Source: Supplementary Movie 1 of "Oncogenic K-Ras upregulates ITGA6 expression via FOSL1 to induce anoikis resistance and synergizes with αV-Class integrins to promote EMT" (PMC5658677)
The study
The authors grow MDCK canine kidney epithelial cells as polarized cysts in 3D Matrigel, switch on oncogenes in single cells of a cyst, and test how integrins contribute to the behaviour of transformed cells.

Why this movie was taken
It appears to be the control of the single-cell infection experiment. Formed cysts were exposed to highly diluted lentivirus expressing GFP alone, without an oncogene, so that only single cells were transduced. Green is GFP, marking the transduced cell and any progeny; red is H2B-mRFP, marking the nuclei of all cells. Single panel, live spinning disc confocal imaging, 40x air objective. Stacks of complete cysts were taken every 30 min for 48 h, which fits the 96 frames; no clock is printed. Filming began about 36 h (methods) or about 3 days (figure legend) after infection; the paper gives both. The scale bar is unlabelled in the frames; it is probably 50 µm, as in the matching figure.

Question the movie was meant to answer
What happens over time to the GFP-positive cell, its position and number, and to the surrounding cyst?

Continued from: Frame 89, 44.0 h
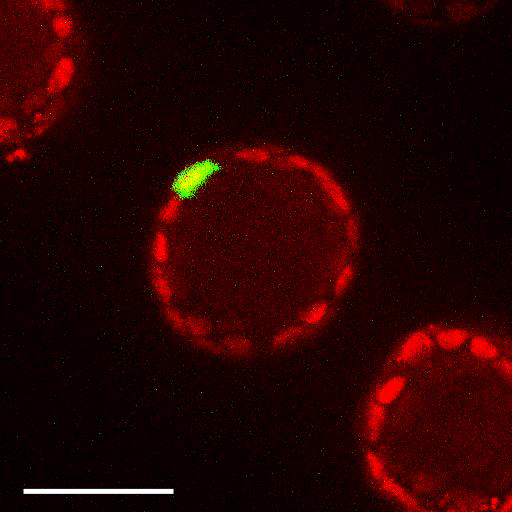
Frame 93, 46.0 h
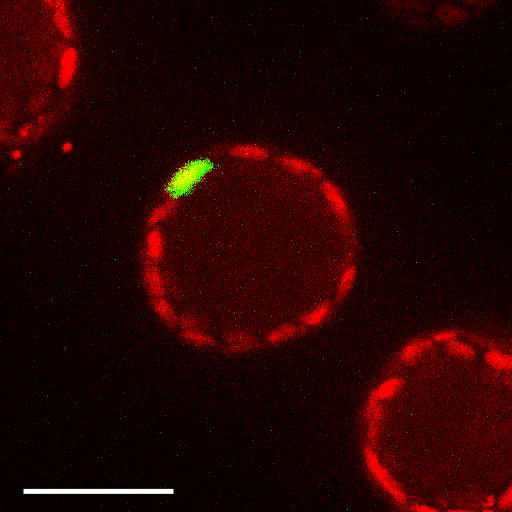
An unlabelled cell in the lower-right cyst probably enters mitosis. Its broad nucleus, about 12 µm long at 44.0 h, turns within 30 min into many small H2B clumps in a rounded area, as in late prophase or prometaphase. By 45.0 h a compact bar about 8 µm long lies there, as in a metaphase plate seen edge-on. At 45.5 h a brighter and a fainter clump lie about 5 µm apart along the wall, possibly early anaphase, but at 46.0 h I see one smoother oval with a dim tail. The two clumps do not resolve into daughters; one may lie at another depth, and nuclear fragmentation in a dying cell remains possible.

The GFP-positive cell stays single and flush, moving about 2 µm, mostly outward with its wall, so creep has paused. The top nucleus even slips back slightly. The section becomes about 3% wider and 2% shorter, more like a shape change than fluid gain. The cell's basal bulge subsides, consistent with relieved crowding.

In the upper-left cyst, a compact H2B-positive body now lies clearly in the matrix, where only a faint spot lay closer to the wall 30 min earlier. This fits basal loss of dead material, though older debris could have drifted into the section.

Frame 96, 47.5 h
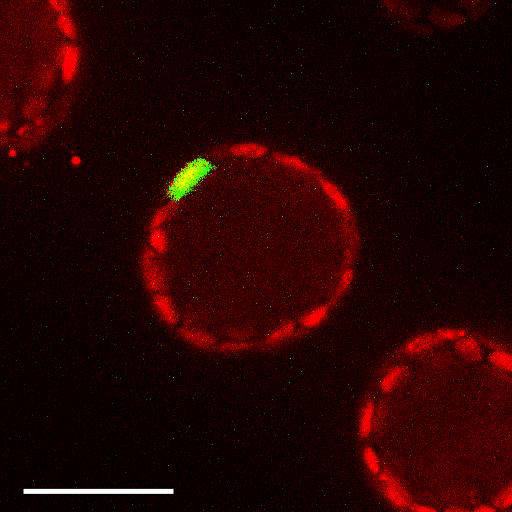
The central epithelium has paused, and the GFP-positive cell ends the movie still single and flush in the wall, with no net movement over these 1.5 h. Top and lower-right nuclei also hold their places and the cyst keeps its size. Having crept tens of µm around the lumen without visible division or exit, the cell indicates that infection, GFP and imaging did not visibly disrupt its integration, though this is one cell seen in one section.

In the lower-right cyst, an upper-left wall nucleus climbs about 4 µm and turns to lie along the wall. A slender nucleus sharpens from diffuse H2B signal just behind it, mainly by 47.0 h; arrival from another depth is likelier than division. With no clear daughter pair, the suspected mitosis there stays unproven. Small H2B-positive dots in the top wall could be debris.

Beside the upper-left cyst, the compact body jumps about 5 µm farther into the matrix, mostly by 46.5 h, consistent with loose debris outside the epithelium.

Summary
An MDCK cyst is a polarized epithelial monolayer around a fluid-filled lumen. Junctions hold its cells together, while integrins generally anchor their basal sides to the Matrigel. Over 47.5 h the central cyst kept an open lumen and an apparently single layer. Its GFP-positive cell stayed in the wall and travelled about 70° around the lumen, just under 40 µm if the bar is 50 µm. It moved little until about 9.5 h, crept forward until 17 h, slipped back about 7° by 18 h, recovered by about 20 h, stalled until about 27.5 h, then crept almost continuously until about 42 h and paused. Many neighbouring nuclei moved the same way but unevenly: after 15 h a compact nucleus at the lower right advanced only about 10° while the GFP-positive cell advanced about 50°. The sheet therefore probably moved collectively while cells slipped or left the section locally. Cell shape fluctuated reversibly. The section ended about 10% larger in area, but changes of imaged depth, clearest at 33.5 h, limit conclusions about size or nuclear packing. Unlabelled cysts shed a probable dead cell into the lumen (13 h) and perhaps debris into the matrix (44–47.5 h). One unlabelled cell probably entered mitosis (44.5 h); no division was proven.

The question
The GFP-positive cell remained single, in line with its neighbours and within the wall; it changed position only along the epithelium. The frames at 0, 13.5, 26, 38.5 and 47.5 h show this, with the cyst intact throughout. Temporary bulging, thinning and wedging never became exit. By contrast, in the paper's second movie the labelled mass stands outside the wall at the end. This answers the question clearly for this visible cell, but only partly for the control experiment: it is one cell, viewed in one section, and labelled progeny at another depth cannot be excluded. The movie argues that infection, GFP and imaging do not inevitably cause exit or cyst disruption. It cannot test what integrins or oncogenes do.

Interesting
1. The mature epithelium creeps around its lumen, yet the labelled cell and its neighbours slip back (17–18 h) and some nuclei slide backward (36–38.5 h). Rigid rotation about a tilted axis would not give such unequal speeds near the equator, so junctions probably remodel as cells slip. Coherent rotation is documented in mammary acini [PMC4686989]. Movement of the labelled cell is certain; collective movement is probable. Track all nuclei in full 3D stacks with labelled junctions and matrix beads, then inhibit Rac, myosin or integrins.

2. Compact H2B bodies appear in the lumen of one cyst and outside another. In other control MDCK cysts most dying cells lie inside, consistent with apical extrusion [PMC6030118]. Death is probable for the luminal body; basal exit is tentative because debris could drift into focus. Caspase and membrane reporters with 3D tracking would test this.

3. The GFP-positive cell shows no visible division for 47.5 h, and the central cyst shows no proven mitosis, although a cell in a neighbouring cyst probably enters one. Contact inhibition may keep mature cysts mostly quiescent, but half-hour gaps and single sections could hide divisions; confidence is low for the cyst. FUCCI, EdU or Ki67, plus nuclear counts in complete stacks, would decide.

